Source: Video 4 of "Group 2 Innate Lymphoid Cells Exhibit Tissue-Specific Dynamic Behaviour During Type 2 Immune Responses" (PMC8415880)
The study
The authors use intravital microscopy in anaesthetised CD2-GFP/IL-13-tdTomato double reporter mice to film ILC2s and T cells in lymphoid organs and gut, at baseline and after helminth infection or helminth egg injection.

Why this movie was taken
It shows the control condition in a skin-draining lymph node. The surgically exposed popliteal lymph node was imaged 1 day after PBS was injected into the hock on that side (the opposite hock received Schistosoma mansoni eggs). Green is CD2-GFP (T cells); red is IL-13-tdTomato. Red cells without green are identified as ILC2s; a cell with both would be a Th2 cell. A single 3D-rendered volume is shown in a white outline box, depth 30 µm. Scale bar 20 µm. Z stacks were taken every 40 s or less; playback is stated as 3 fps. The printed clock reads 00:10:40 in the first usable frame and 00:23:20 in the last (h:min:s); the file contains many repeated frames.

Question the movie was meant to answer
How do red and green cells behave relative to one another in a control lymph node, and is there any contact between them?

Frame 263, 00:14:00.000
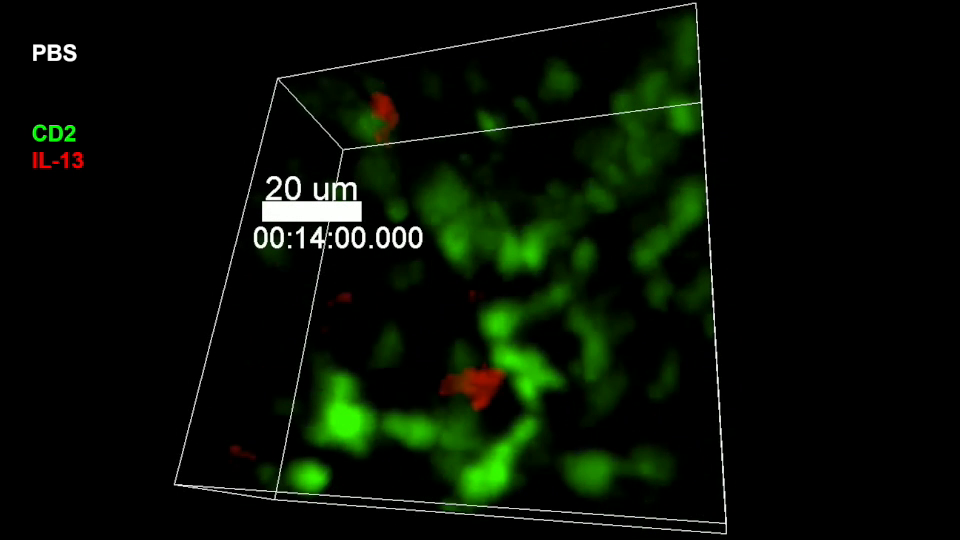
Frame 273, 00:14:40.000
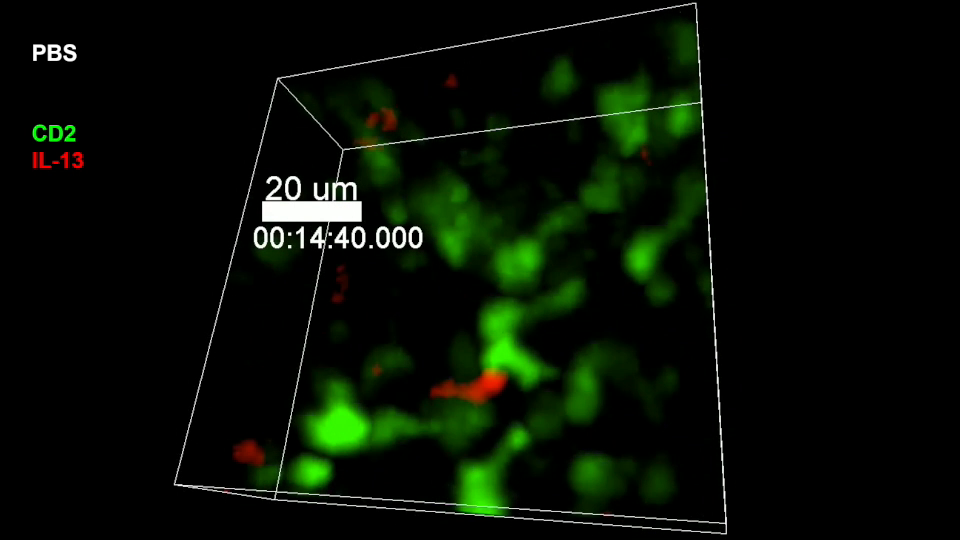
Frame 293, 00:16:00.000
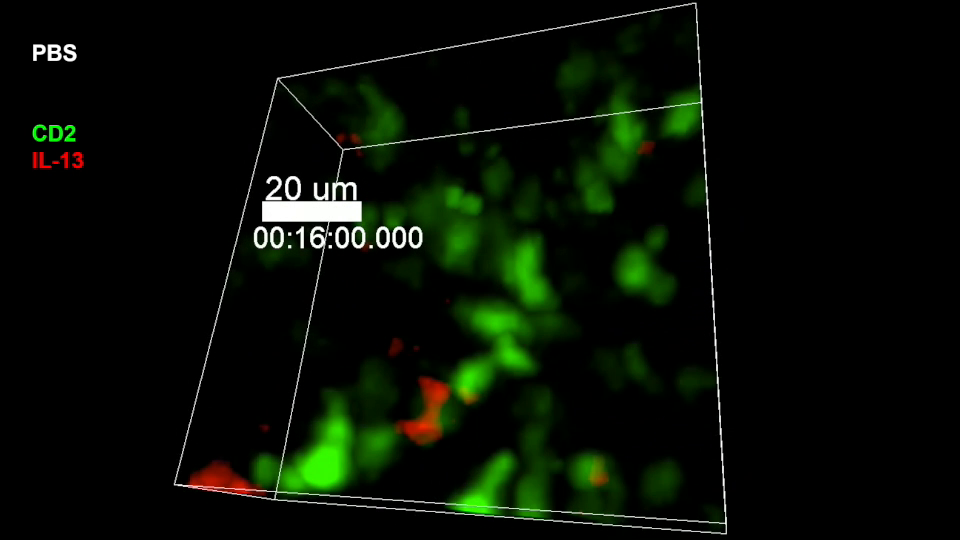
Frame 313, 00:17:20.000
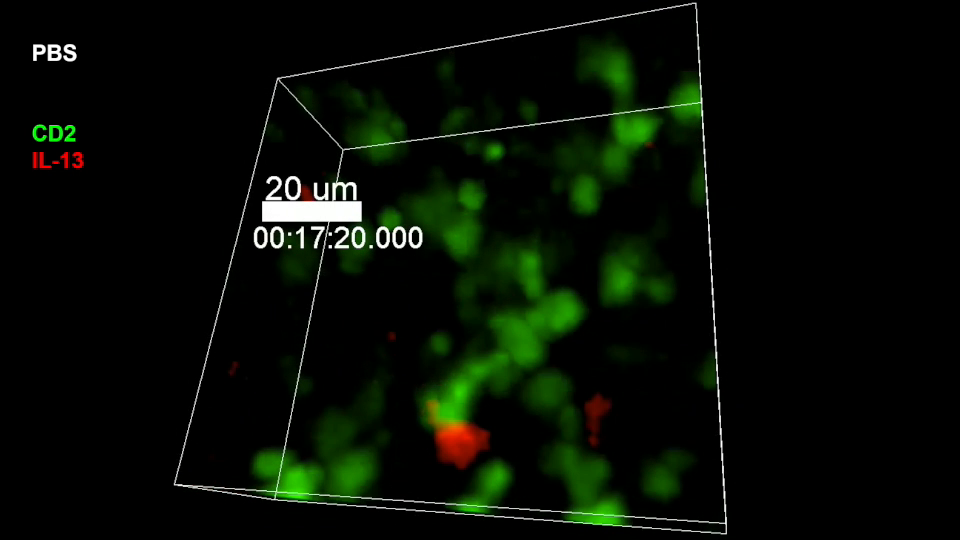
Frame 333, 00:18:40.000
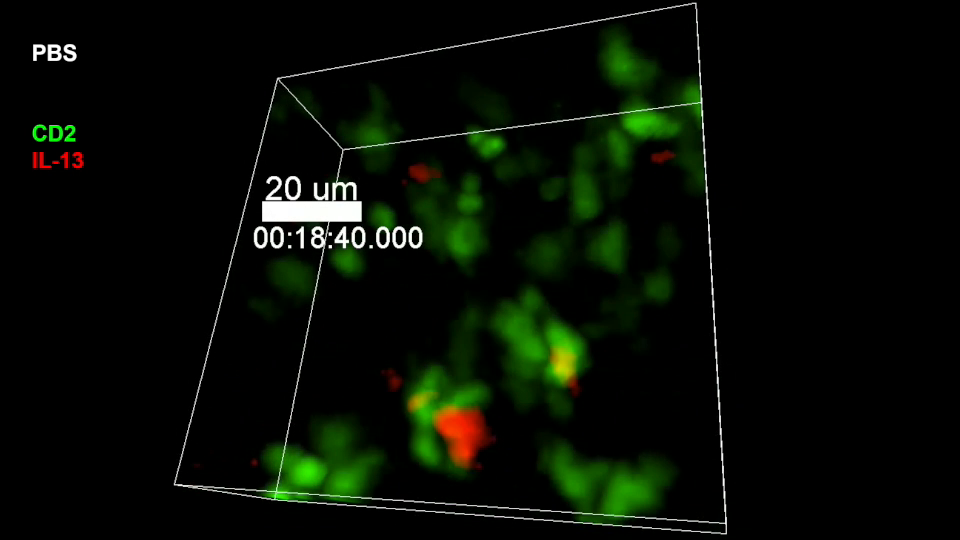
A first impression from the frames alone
A T cell extends after a departing ILC2 and closes the gap. Seen: between 14:40 and 16:00 the ILC2 body shifts about 10 µm from the T-cell cluster. By 17:20 the T cell has stretched into a rod that meets it and then keeps pace as the ILC2 shifts again, while surrounding T cells show no shared movement. Inference: the T cell may be held by adhesion, attracted by a local cue, or simply using the same stromal path. The background asks only whether the cells touch; this raises the question of which cell maintains the contact, and it may be the T cell. It is one event sampled every 40 s, so chance remains possible.

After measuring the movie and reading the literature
T cell and ILC2 briefly part, then re-touch
In a resting lymph node one T cell lengthened and met an innate lymphoid cell that had just moved off, but this was one of three partings in the movie, the innate cell partly turned back, and random placement of the same track closes such gaps in about a quarter to a third of trials.

First, what counts against the finding. The movie holds three partings of an ILC2 from a T cell, and the gap re-closed after one. The tests that would settle cause (raw 3D tracks at 10 s, labelled stroma, adhesion or chemokine block, many pairs) cannot be run on a rendered movie.

What is seen. Between 14:40 and 16:00 the ILC2 body moves about 11 µm, opening a projected gap of 4-5 µm at 15:20. The lowest T cell of the clump advances about 5 µm per volume for two steps, then 2-2.5 µm, and lengthens from about 8 to 11-17 µm depending on threshold, meeting the ILC2 by 16:40-17:20. The field does not drift. With the green channel frozen at 15:20 the final contact does not form, so T-cell motion is needed; at the loosest threshold, though, the ILC2 itself does most of the narrowing at 16:00.

What was overstated. These are four time points. After 16:00 the ILC2 turns under the T cell while the tip slows, so it is not simply followed. Separation is uncertain: a red piece lies on the T-cell border at 15:20 and on its tip at 16:00, joined to the ILC2 only at the faintest threshold.

Is it more than chance? Moving the ILC2's own track to random places and times closed a similar gap in 25-33% of trials, and it stayed closed in 15-22%. The null is limited: one movie, projection, any green cell. Tip speed is ordinary for T cells. In the other two partings, the main ILC2 leaves at 22:00-23:20 unfollowed, and a second red cell leaves at 20:40 while its T cell moves about 14 µm the opposite way. That T cell does show a thin process towards the departed cell, most likely its tail. In S2 the T cell stays and the ILC2 makes contact; in S6 likewise by eye. These are other tissues, so weak controls.

Literature. Fig 4H appears to show this pair at about 17:20, so the contact is published; who approaches is not discussed. Crawling T cells making moving contacts are known, as are ILC2-T cell contacts in nodes by confocal. A limited search found no report of T cells following ILC2s.

Verdict. A real single event, partly mis-described; most likely two crawling cells meeting again (about 70%). A short-lived tether (about 20%) is untested.

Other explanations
1. Residual adhesion or tether (about 20%). For: red piece on the T-cell tip at 15:20 and 16:00. At the second cell's parting the T cell also shows a thin process pointing towards the departed red cell at 20:40-21:20 (by eye). Against: the red join exists only at the faintest threshold and the piece is gone by 16:40; the other T cell's body moves away, so its process is more likely a tail; a loose red fragment at 22:40 is followed by no T cell.
2. Attraction by a cue from the ILC2 (about 5%). For: direction of extension. Against: 1 of 3 partings, chance rate 25-33%, none in S2.
3. Another T cell from a different depth, or overlap only in projection (about 5%). For: no rotated view before 19:20. Against: blob and rod appear continuous and similarly bright, maximum 227, 181, 207. Depth remains untested.
4. Drift, splice, repeated frames: excluded.

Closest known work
Nearest: PMC8415880 (opened; source). Same contact in Fig 4H and contact durations. Left as new: only the single preceding sequence (parting, T-cell extension, re-contact).
PMC11176369 (passages opened): ILC2-T cell contacts in mediastinal node with receptors polarised at the contact, by confocal; the passages read describe no movement.
PMC4755752 (passages opened): T cells crawl 10-15 µm/min along the reticular cell network; no ILC2s in the passages read.
PMC4629691 (passages opened): review of T-cell motility in scanning dendritic cells; different partner.
PMC6743022 (passages opened): kinapse-like T-cell motility; dendritic cells not visualised.
PMC6682365 (abstract in search only): ICAM on dendritic cells and stable conjugates.
Lead from memory, untested: B cells leading attached T cells (Okada 2005); PMC1088276 not available.

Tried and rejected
Drift, splice, repeated frames: rejected. ILC2 alone closes the gap: rejected for 16:40-17:20, but it does most of the narrowing at 16:00 at the loosest threshold. 'Keeps pace': rejected, the ILC2 turns and the tip slows. General following: not supported, 1 of 3 partings in S4 and 0 of 2 other movies. Clean separation at 15:20: doubtful; continuous tether: not proven. My first by-eye value for the last tip step (about 1 µm) was replaced by 2.0-2.5 µm. S3 unusable.

